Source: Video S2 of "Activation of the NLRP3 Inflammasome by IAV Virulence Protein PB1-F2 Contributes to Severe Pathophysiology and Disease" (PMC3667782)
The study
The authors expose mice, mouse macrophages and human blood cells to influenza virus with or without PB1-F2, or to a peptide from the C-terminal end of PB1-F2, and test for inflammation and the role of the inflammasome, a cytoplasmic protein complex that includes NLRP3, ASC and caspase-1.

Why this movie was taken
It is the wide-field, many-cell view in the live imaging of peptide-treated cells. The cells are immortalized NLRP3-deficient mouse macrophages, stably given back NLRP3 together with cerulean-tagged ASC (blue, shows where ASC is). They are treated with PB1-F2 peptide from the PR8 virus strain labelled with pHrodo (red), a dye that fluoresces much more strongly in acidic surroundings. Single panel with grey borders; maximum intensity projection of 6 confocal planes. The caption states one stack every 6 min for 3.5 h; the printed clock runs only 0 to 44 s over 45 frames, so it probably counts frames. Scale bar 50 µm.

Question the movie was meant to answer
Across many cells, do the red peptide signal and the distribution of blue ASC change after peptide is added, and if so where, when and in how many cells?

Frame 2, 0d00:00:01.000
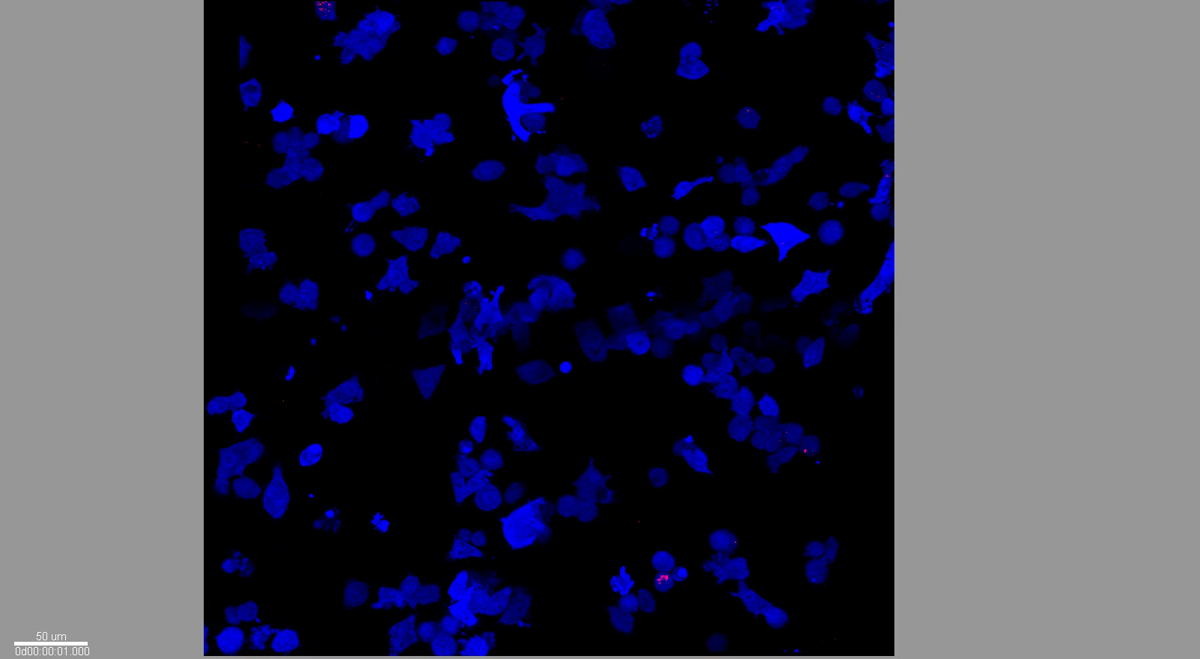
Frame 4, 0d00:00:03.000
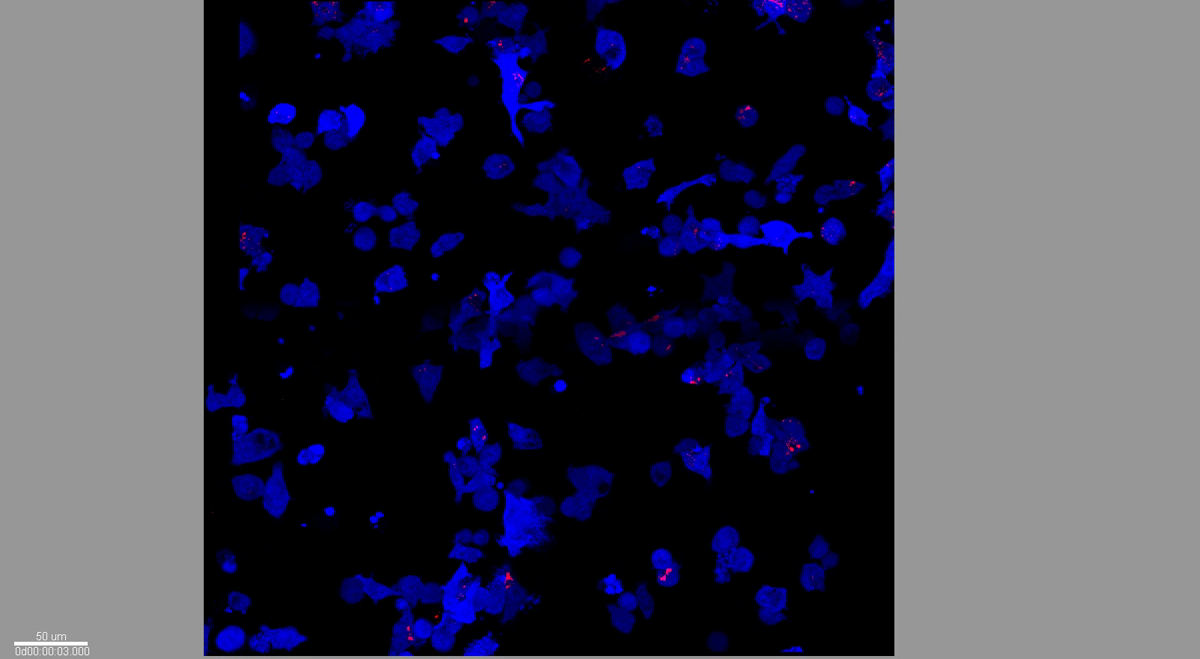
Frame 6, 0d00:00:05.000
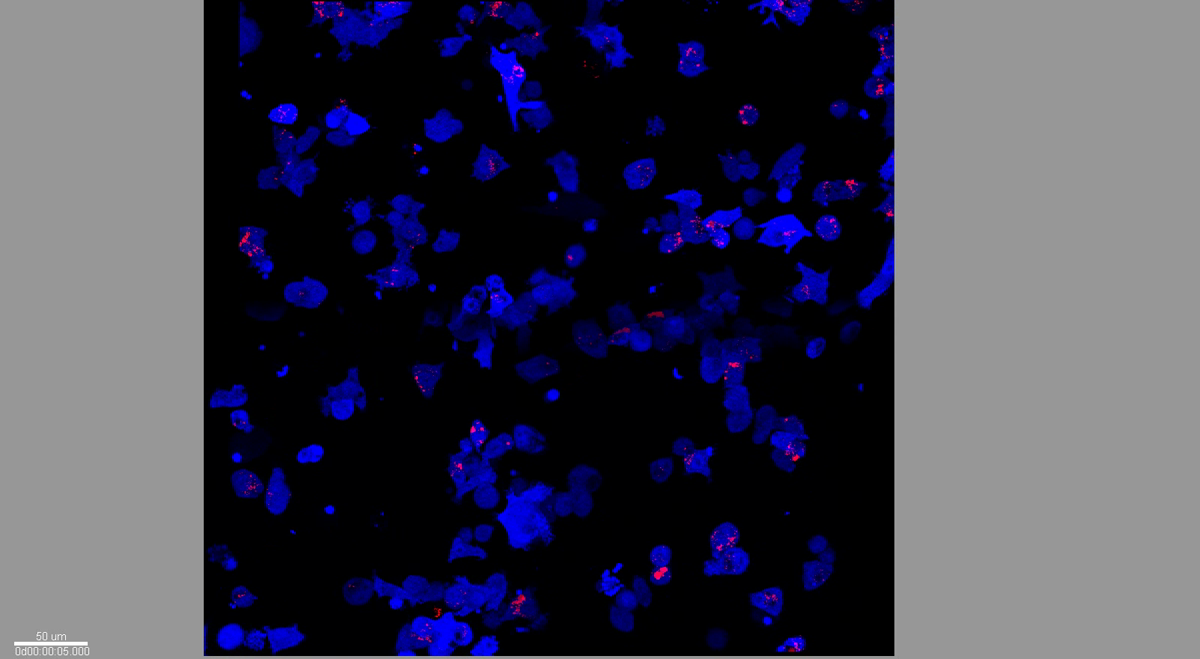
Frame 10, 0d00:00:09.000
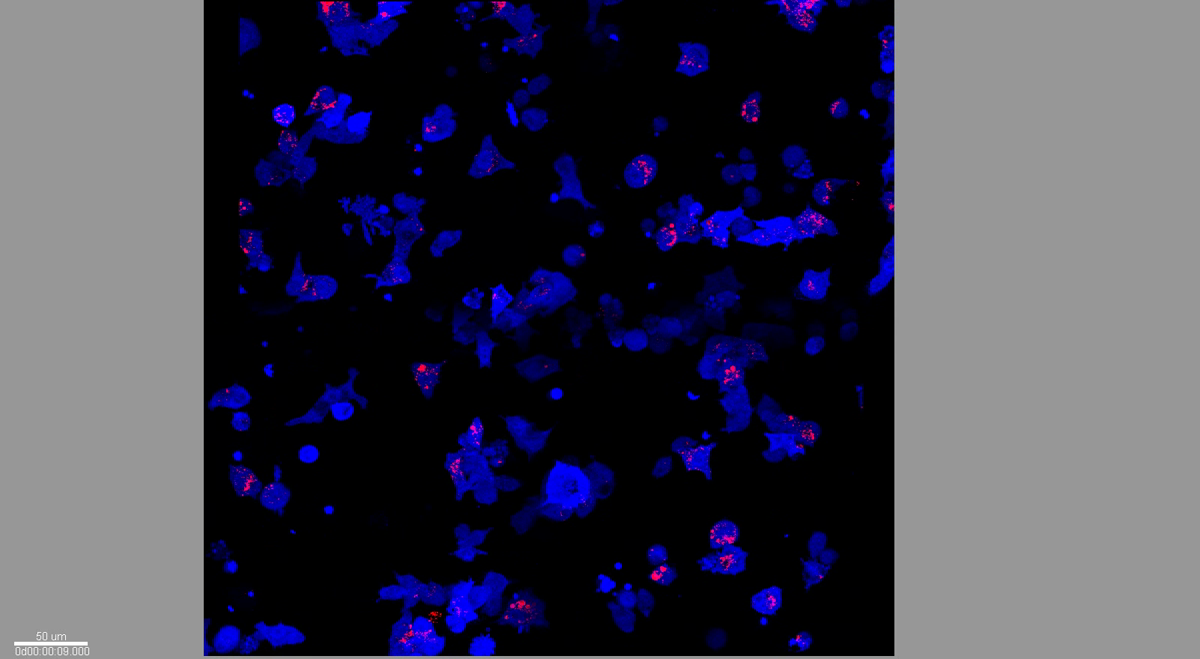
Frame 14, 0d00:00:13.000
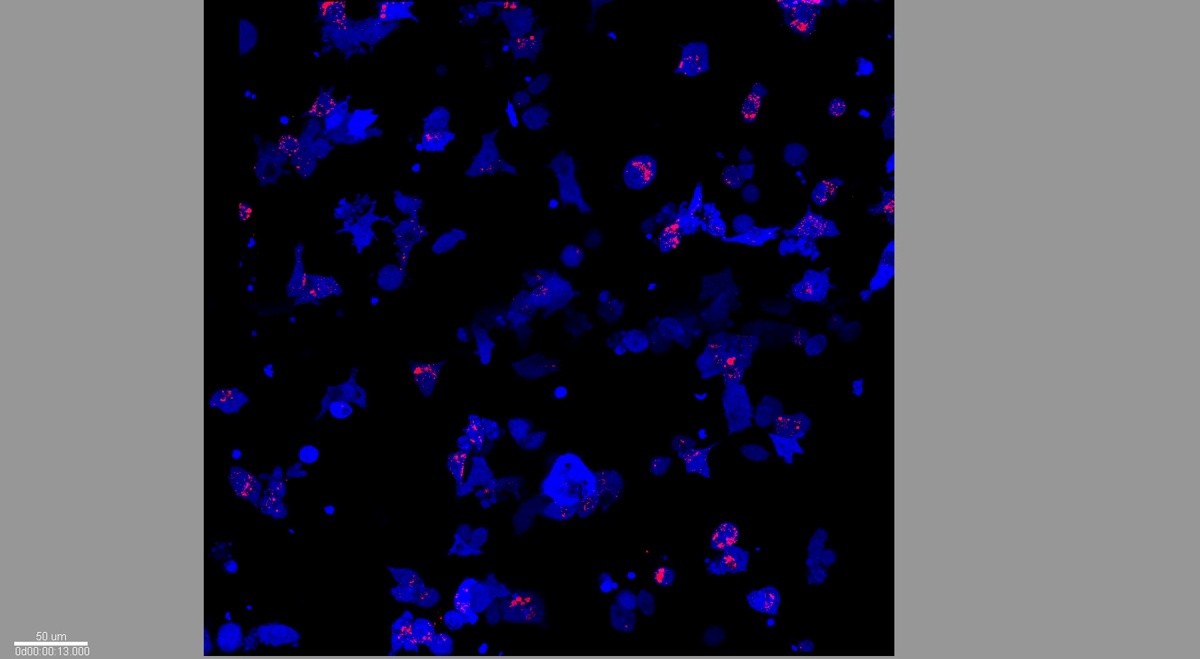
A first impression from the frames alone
The first peptide-positive cell appears to consolidate its acidic puncta into two or three giant round compartments that stay bright to the end. Frames: this site starts as a tight cluster of puncta (frames 2-11). By about frames 24-30 it shows three smooth round pHrodo bodies, and by frames 34-45 one or two. By eye against the scale bar each is several micrometres wide. It stays among the brightest pHrodo sites while total signal falls, and no new compact ASC body is seen draining from it. The earlier notes favoured clustering over fusion in another cell and did not follow this one. Established knowledge: pHrodo brightness needs acidity, so sustained brightness implies intact, proton-pumping compartments. Inference: vesicles may fuse, or swell around undegraded aggregated peptide, into a giant acidic vacuole. A cell that contains peptide this way could be protected from the lysosomal damage thought to trigger NLRP3. Alternatives are an engulfed peptide-loaded apoptotic fragment, a large peptide aggregate, or tightly packed puncta merged by saturation and projection.

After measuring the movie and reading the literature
One macrophage gathers peptide into giant bright bodies
In one of 13 macrophage sites still red late in the film, with a smaller second example, packets of a swallowed flu peptide gather into one or two very large round bodies that stay bright while red fades elsewhere; whether the packets truly fuse was not testable.

What cannot be settled comes first. Fusion needs a membrane marker, a single lumen needs unsaturated planes, and acidity needs a second, pH-insensitive dye; this movie has none. A volume test I first relied on did not hold: over every frame and three thresholds the summed volume wanders too much to separate fusion from clumping.

The observation itself is real. Near the lower edge, one rounded macrophage takes up labelled peptide early: at frame 2 it holds 65% of field red. Its packets form an irregular cluster until about frame 20, then three smooth bodies, two by frame 34, and one large body with a remnant by frames 43-45, about 6-7 µm across. Field red falls from about 399k to 73k while this site stays level, so its share rises from 6% to 38%. No compact ASC body is seen in it.

Up to half of the red pixels are clipped, so I used blue as an independent channel. ASC signal at the red centre matches cytoplasm at frame 4 and is about a third of it at frames 38 and 45; by eye, holes with blue rims match the red bodies at frames 34-38. This favours large compartments inside the cell. It is not decisive: the ratio rises to 0.84 at frame 39, and two cells with merely clustered puncta also show reduced blue.

The behaviour is uncommon. Of 13 late red sites tested, one shows the giant body and one a smaller, weaker version at a cell edge. Video S1 shows only small puncta that vanish, and Video S3 has no uptake. Protection is unsupported: the cell persists, but so do at least four without giant bodies. Nothing was seen entering from the dying neighbour.

Coalescence of the cell's own peptide-loaded phagolysosomes remains the best reading, about 0.6, with packed puncta (0.2) and large aggregates in vacuoles (0.15) still open.

The source paper reports lysosomal uptake and specks; in Figures 3, 4 and S2, Text S1, and the text read, it does not describe this. The nearest opened paper, PMC8610251, shows macrophage lysosomes becoming fewer and larger under PIKfyve inhibition; PMC3279510 shows giant acidic Leishmania vacuoles fusing. What remains new is only the cargo, in one clear cell. A membrane marker, a second dye and a galectin-3 reporter, followed across many cells, would show whether coalescence goes with escaping speck formation.

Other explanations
1) Packed puncta merged by saturation and projection, about 0.2. For: 40-52% clipped pixels; nearly constant projected area; clustered cells also lower blue. Against: smooth round late outlines, and blue holes with rims by eye. It is the likely reading before about frame 20. 2) One or more large undegraded aggregates within vacuoles, about 0.15, compatible with coalescence. For: the >100 kDa fraction is what is taken up and Figure S2 brightfield shows dark clumps. Against: bodies change number and shape. 3) Osmotic swelling without fusion: below 0.05 as sole cause, since body number falls; possible contributor, as the volume estimates drift upward. 4) Engulfed peptide-loaded apoptotic fragment: below 0.05. The neighbour above disappears between frames 12 and 13, but the focal cell is red from frame 2 and nothing is seen entering. 5) Colour compression or crosstalk as cause of the hole: bright red at frames 2-4 gives no hole.

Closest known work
Nearest: PMC8610251 (opened). RAW macrophage lysosomes become fewer and larger under PIKfyve inhibition with total lysosome volume unchanged. Same: number down, size up in macrophages. Differs: drug-induced, dye-loaded lysosomes; here peptide-loaded, no drug, and volume conservation not established. PMC3279510 (opened): large Lysotracker-positive Leishmania vacuoles (order of 10 µm) fuse in live macrophages; same size and acidic vacuole behaviour, but parasite-driven and proven from 48 h. PMC8294585 (opened by keyword): PB1-F2 fibres and lung inflammation; passages returned contain no phagosome imaging. PMC2998430 and PMC11171791: search abstracts only. Source PMC3667782 (opened). Left as new: only the sight of this behaviour in one clear cell with PB1-F2 peptide cargo.

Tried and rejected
Volume conservation as proof of fusion: withdrawn after the every-frame, three-threshold rerun. Blue hole as decisive proof of one lumen: downgraded, since two clustered-puncta cells also show reduced blue and the focal ratio fluctuates. Uptake of the dead neighbour: not seen frame by frame. General feature of treated cells: rejected, 1 of 13 clear plus 1 smaller. Survival benefit: not testable; dispersed-puncta cells also persist. Second cell's hole: weak evidence, because the body sits 3-4 px from the cell edge where blue is thin. Small holes without visible red occur in a very bright Video S1 cell.

